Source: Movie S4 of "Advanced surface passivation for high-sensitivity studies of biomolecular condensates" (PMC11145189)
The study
The authors develop a coating of the surfactant Pluronic F127 on hydrophobic glass for imaging condensates made from purified proteins, with optional biotin-NeutrAvidin anchor points to hold droplets in place. There are no cells.

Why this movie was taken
It is part of the single-molecule tracking of polySIM in immobilised condensates of two engineered multivalent proteins, polySUMO and polySIM (about 5 µM, 25 mM HEPES pH 7.5, 150 mM KCl). For tracking, 0.1% of polySIM carried Atto 647N, so bright spots (shown in blue) should be individual labelled polySIM molecules. Imaging was by inclined-sheet (HILO) microscopy at 50 Hz (20 ms per frame); the first 100 frames of each recording were discarded so that only newly entered molecules were followed. The coloured lines appear to be tracks (TrackMate), which the authors sorted by average velocity; the colour code is not stated for this movie. Single panel, strongly enlarged. The printed clock runs from 0 to 440 ms. No scale bar; the condensate edge is not labelled.

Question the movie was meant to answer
How do individual polySIM molecules move within a condensate over a fraction of a second?

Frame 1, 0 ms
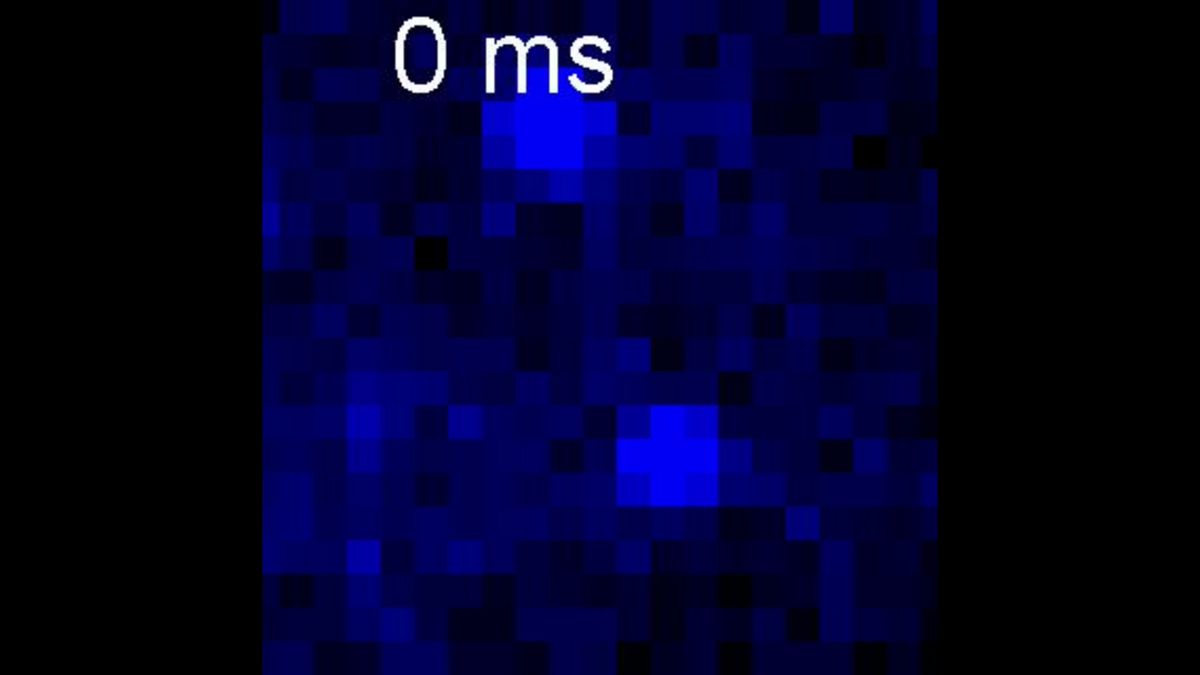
The system is a protein liquid built from two engineered chains: polySUMO carries repeated SUMO domains, and polySIM carries repeated SUMO-interacting motifs, short peptides that dock in a groove on SUMO. In other work, each SUMO-SIM contact is weak and short-lived, but many contacts per chain cross-link the proteins into a network that separates from the dilute solution. A polySIM chain should therefore move only as some of its motifs let go and rebind to other SUMO domains, so its path over fractions of a second reports how tightly the network holds it and how fast it rearranges. Anchoring the droplet helps separate that motion from drift of the whole condensate.

Now two polySIM molecules, probably one Atto 647N-labelled chain each, stand out several spot-widths apart, while the roughly thousandfold excess of unlabelled polySIM, and all the polySUMO, stays unseen. Both signals are compact, only about three or four pixels across, so neither molecule travelled far enough to smear its image visibly during the 20 ms exposure. That fits chains slowed by the dense network, but one frame cannot tell slow diffusion from being stuck. The condensate edge is not visible either, so their place within the droplet is unknown.

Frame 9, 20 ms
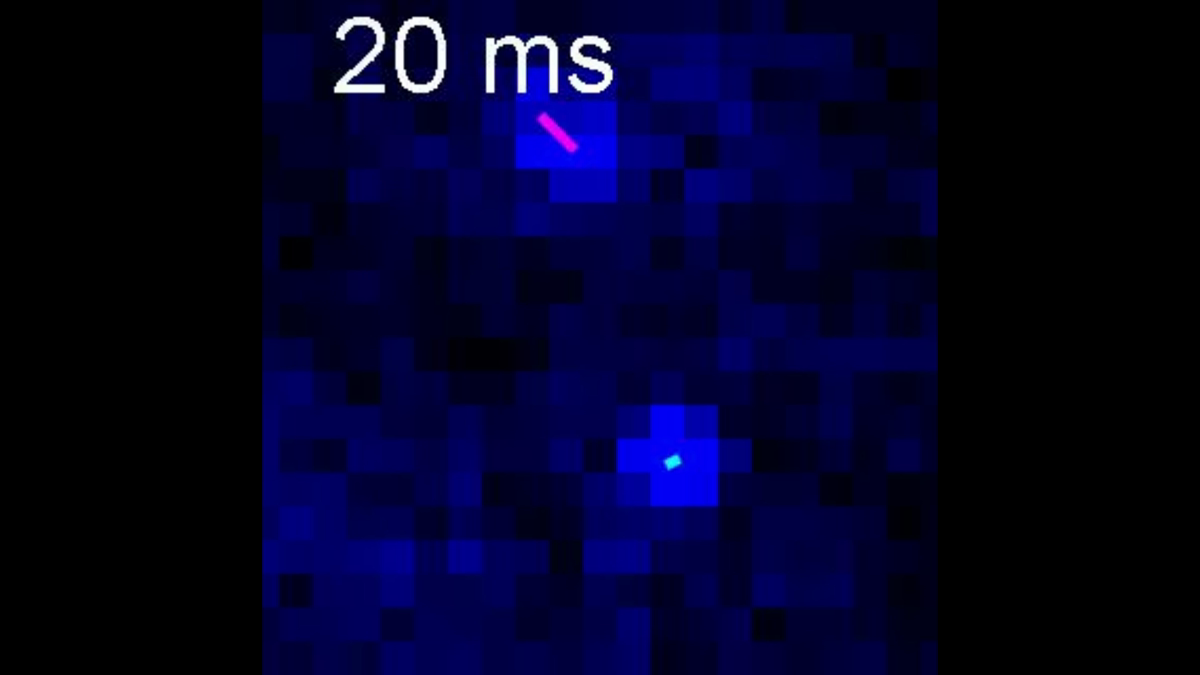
The two polySIM chains have already moved by different amounts within one 20 ms step. The upper molecule's track spans about 1.3 camera pixels, while the lower one's covers less than half a pixel, small enough to be mostly localisation error. Because the two did not shift together, drift of the whole droplet cannot explain the difference; the upper chain moved relative to the lower one.

The upper chain may be held by fewer SUMO-SIM contacts at this moment, or sit in a looser patch of network, and the lower one by more. Chance alone could also give this, since random steps of a single diffusing species vary widely, so one step does not establish two mobility classes. The upper molecule's signal is also dimmer and less compact, which would fit movement during the exposure or out of focus, though dye fluctuation could dim it too. The lower chain stays bright and compact, as expected for a molecule held nearly in place.

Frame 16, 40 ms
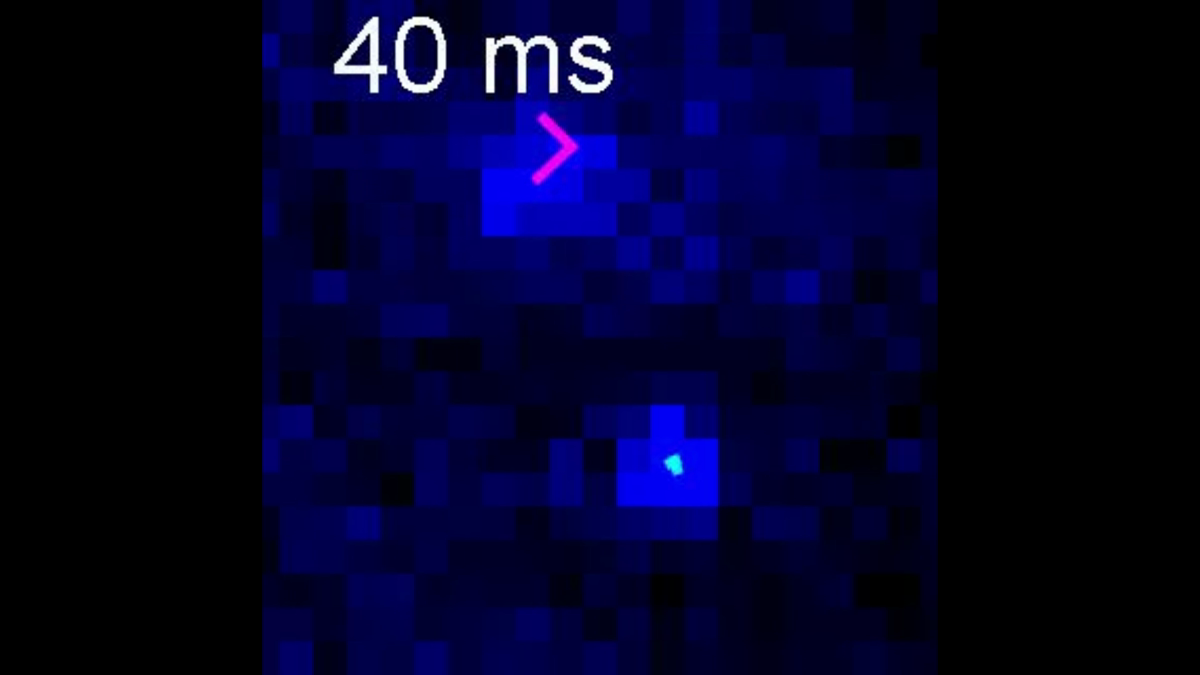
The upper polySIM chain keeps moving through the network while the lower one stays almost in place, so their difference has now lasted two consecutive steps. The upper chain's second step, about 1.4 camera pixels, is about as long as its first, but it turns by about a right angle. Its whole signal shifts with the track, so localisation error in this dim molecule is unlikely to explain the step. A sharp turn is what thermal diffusion would give, with each step independent of the last, and it argues against steady flow or drift.

The lower chain shifts by only a fraction of a pixel again and stays compact. Several of its motifs may remain docked on SUMO domains, so that releasing one does not free the chain, but attachment at the glass or at the droplet's surface would look the same. The upper molecule's signal remains broad, consistent with motion during the exposure. Chance is now a weaker explanation for the difference, but two steps still cannot separate distinct mobility states.

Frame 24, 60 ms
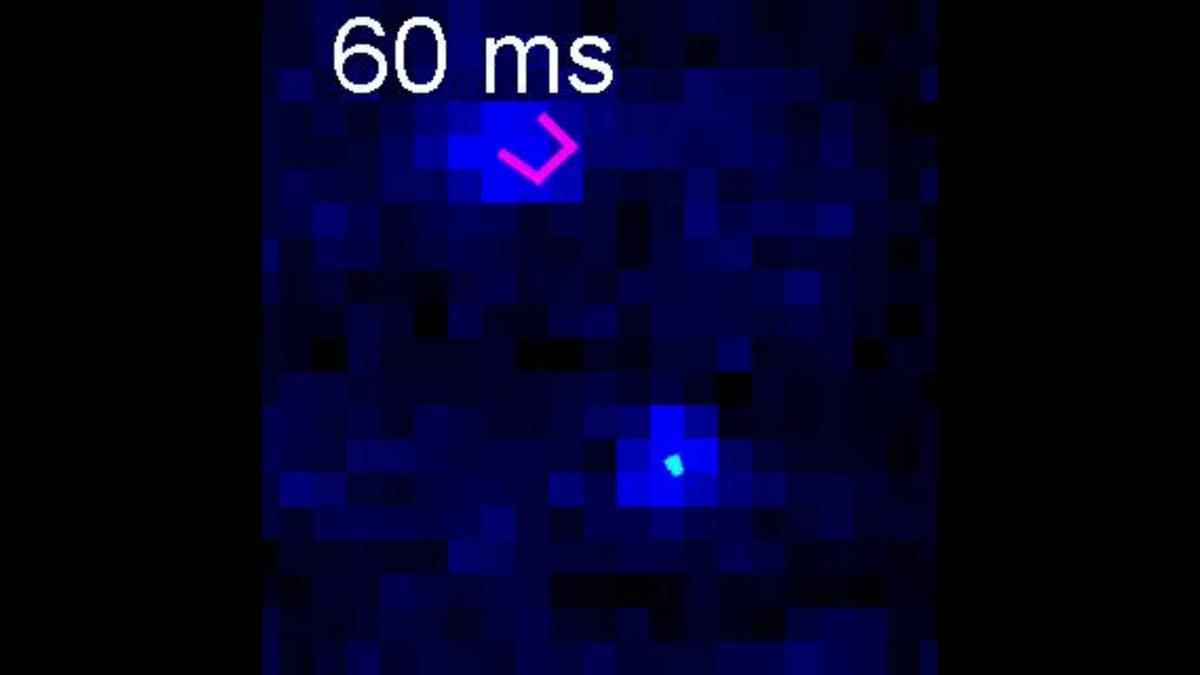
The upper polySIM chain is still wandering through the network without getting far. Its third step is again over one camera pixel and turns by about a right angle, so three steps totalling about four pixels leave it only about one and a half pixels from where it started. Free diffusion would often give such a result, since random steps partly cancel. The chain could instead be exploring a pocket bounded by cross-linked neighbours, or be tethered by a few docked motifs; three steps cannot tell these apart.

Its signal is now brighter and more compact than at 40 ms although the step is similar, so the earlier broadening was not a simple measure of its speed; focus, dye fluctuation or the path taken within the exposure probably contributed.

The lower chain remains within about half a pixel for a third step, making persistent holding more plausible. SUMO contacts could do this, but so could sticking to the coated glass or lodging at the droplet's surface; in the companion recording of immobile polySIM, most such molecules lie at the condensate edge.

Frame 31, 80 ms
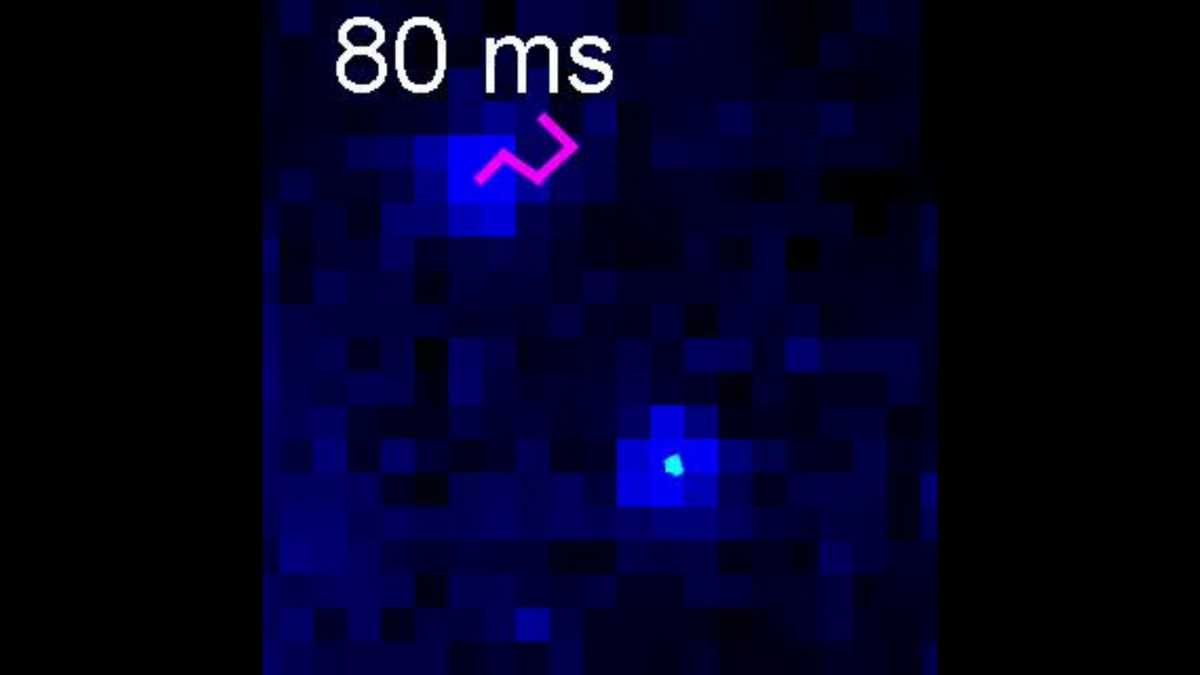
The upper polySIM chain is now spreading away from its starting point, which weakens the idea that it was shut in a pocket or tethered within about one and a half pixels. Its fourth step, a little over one camera pixel and again near a right angle, carries its compact signal with it and puts it roughly two and a half to three pixels from its start. That net distance is close to what four independent random steps of this size give on average, so plain diffusion suffices so far. A wider cage, or a tether that itself moves, remains possible.

The chain is probably exchanging SUMO partners fast enough to keep travelling within 20 ms, though binding itself is unseen.

The lower chain stays within about half a pixel for a fourth step, with its signal still bright. Whatever holds it, whether SUMO contacts, the glass or the droplet's surface, has lasted at least 80 ms, making chance an increasingly poor explanation for the contrast.

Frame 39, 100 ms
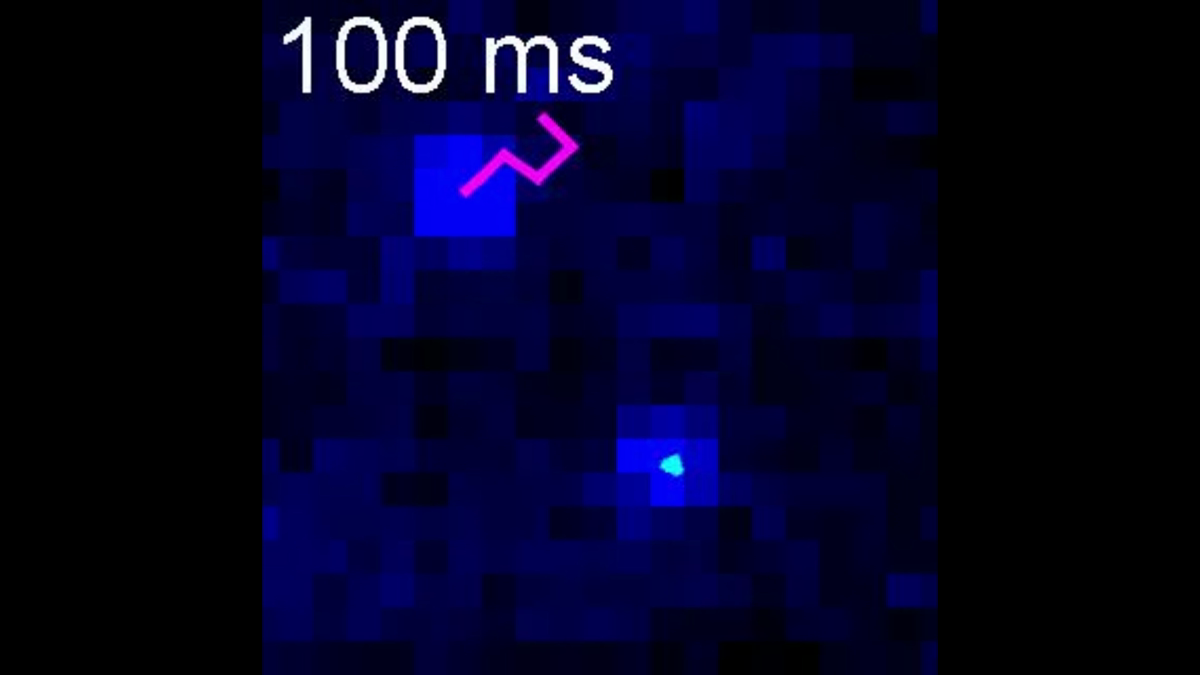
The upper polySIM chain moves only about half a camera pixel in this step, its shortest so far, so it may have been caught more firmly by the network. A chain that docks several more motifs on SUMO domains would slow in this way, but a freely diffusing chain with its earlier step size would make a step this short about one time in five or six. The step continues the previous heading instead of turning sharply, which independent random steps also allow, and it leaves the chain a little over three pixels from its start. Its signal is brighter and still compact, consistent with less movement during the exposure or better focus.

The lower chain stays within about half a pixel, now for 100 ms, yet its signal has dimmed. Brightness can therefore change without travel in the plane, so the upper chain's brightening is weak evidence for capture. Further short steps would strengthen that case.

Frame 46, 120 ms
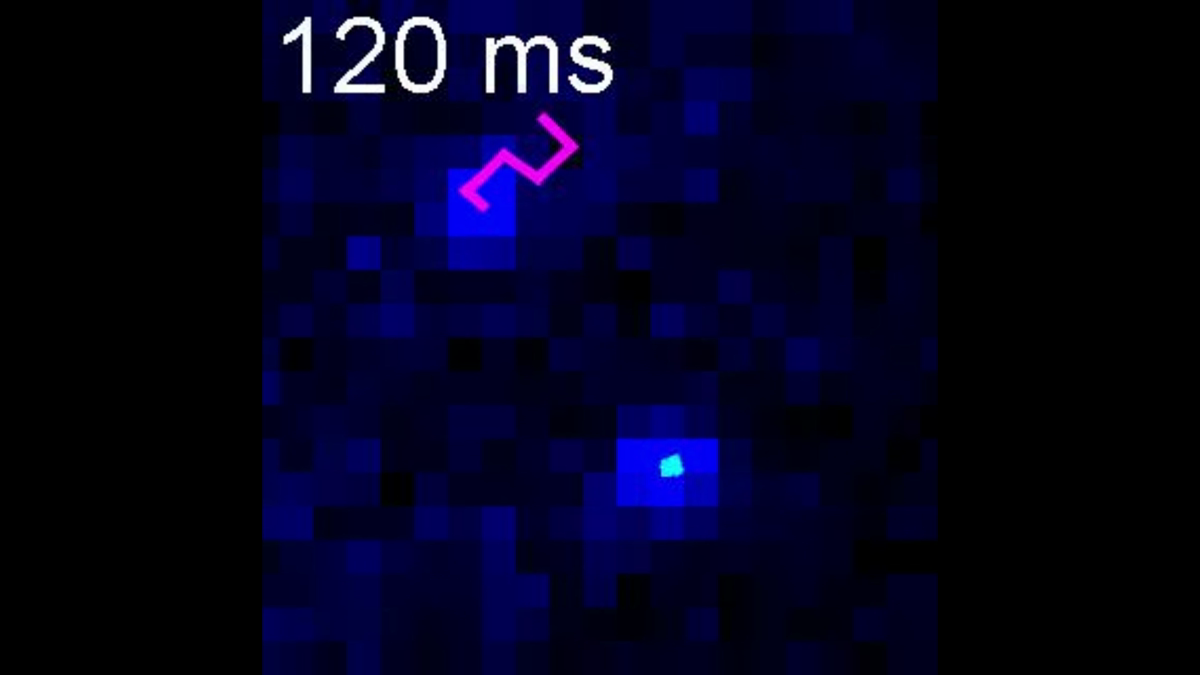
The upper polySIM chain is moving again, so the short step at 100 ms was not a firm capture like the lower chain's. Its sixth step is a little under one camera pixel, with another turn of about a right angle, and its signal shifts the same way. That is longer than the previous step but shorter than the first four. A chain diffusing at the earlier rate would make a step this short about one time in three, so a brief slowing by extra SUMO contacts remains possible but is not needed. The step is mostly sideways to the chain's overall displacement, leaving it still a little over three pixels from its start.

Its signal has become smaller and dimmer, while the lower chain's has largely recovered. The lower chain's dimming was therefore reversible, as expected for dye fluctuation or a small focus change rather than bleaching. The lower chain has now stayed within about half a pixel for 120 ms.

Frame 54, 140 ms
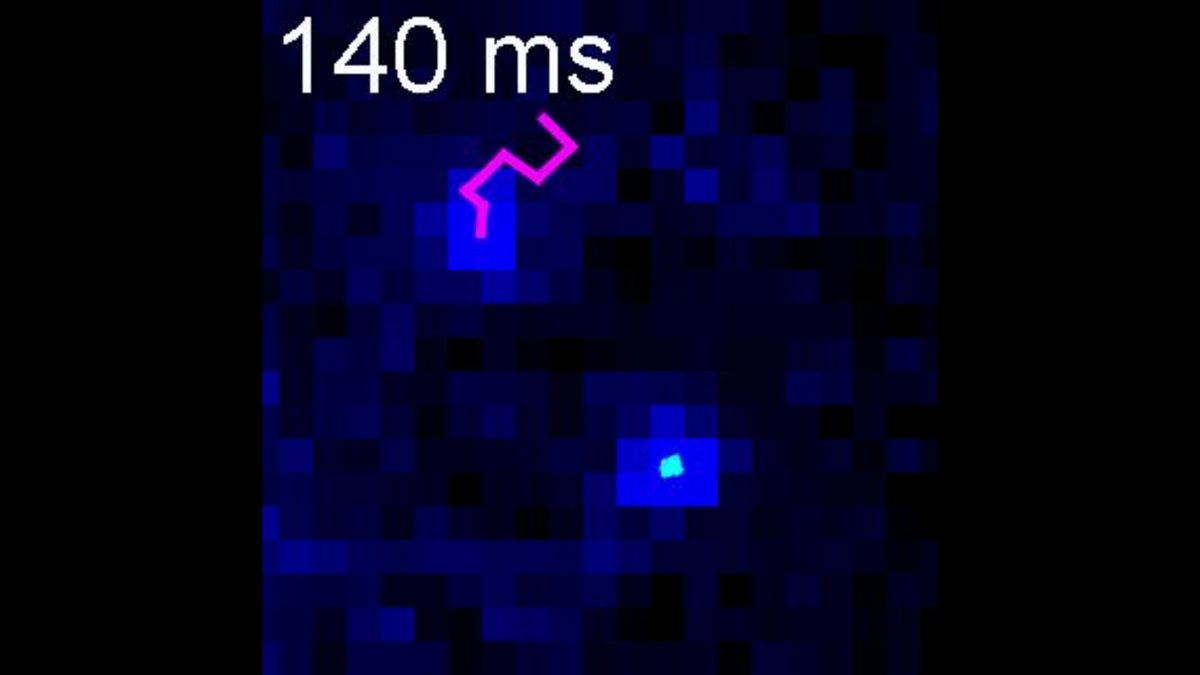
The upper polySIM chain is still working its way through the network, with a seventh step of just under one camera pixel. Its signal advances with the track, brightening on the leading side and fading behind. The step turns less sharply than most and points away from the start, so the chain is now about four pixels out. That further weakens a fixed tether or small cage; seven random steps of these sizes would reach this far about one time in seven, so no directed motion is needed.

The last three steps are all shorter than the first four. Unchanged diffusion would give three steps this small roughly one time in fifteen, and the stretch was noticed only after the fact, so a modest slowing, perhaps from more SUMO contacts or a denser patch, is possible but unproven.

The lower chain remains within about half a pixel, extending its hold to 140 ms. It also argues against droplet drift carrying the upper chain.

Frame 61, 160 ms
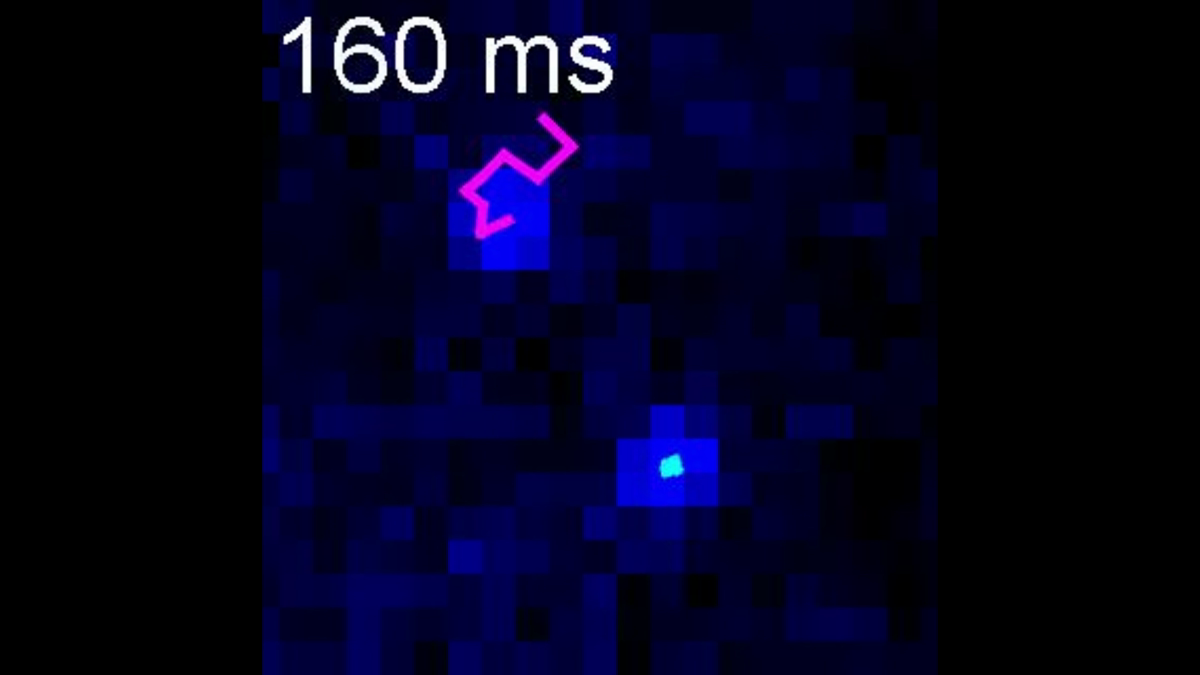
The upper polySIM chain remains mobile and has doubled back, with an eighth step of a little over one camera pixel at an obtuse turn. The whole signal shifts the same way, so the chain probably did move, although an error in its 140 ms position could exaggerate the reversal. This step is about as long as the fourth, which weakens the suggested slowing over the preceding three steps.

The chain is now a little over three pixels from its start, down from about four. That is close to the typical distance for eight independent steps of these sizes, so ordinary diffusion through a network of exchanging SUMO-SIM contacts suffices. An elastic pull from still-docked motifs could also draw it back, but one reversal cannot show this.

The lower chain remains within about half a pixel, so its hold has lasted 160 ms; its slight dimming brings no visible displacement.

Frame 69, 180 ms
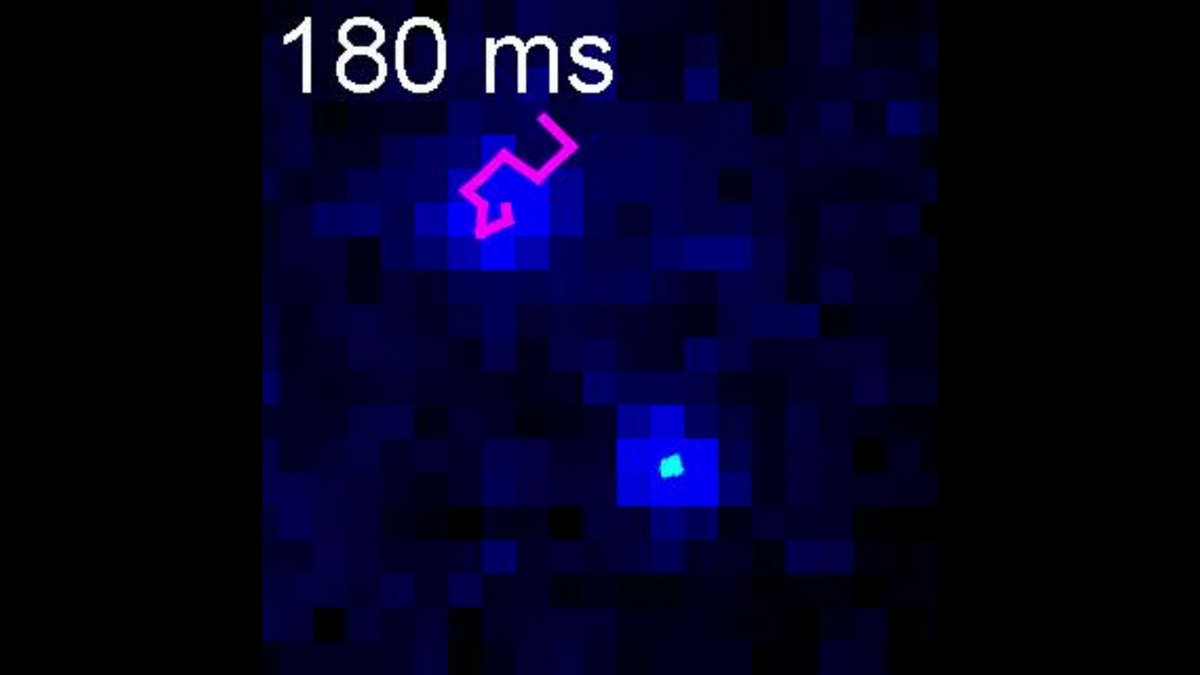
The upper polySIM chain has slowed again, moving only about 0.4 camera pixels. That leaves it a little under three pixels from its start, close to the typical distance for nine independent steps of the sizes seen. Part of so short a step could be localisation error, although the signal does strengthen on the leading side.

This revives the modest slowing doubted at 160 ms. The last five steps are all shorter than, or at most similar to, the first four, and the chain has lingered in a patch about one and a half pixels across since 100 ms. It may have met more SUMO partners or a denser part of the network, but chosen after the fact, the contrast remains within the reach of chance. Its signal has also broadened without a long step in the plane, so a change of depth is another possibility.

The lower chain brightens slightly without moving, still held at 180 ms.

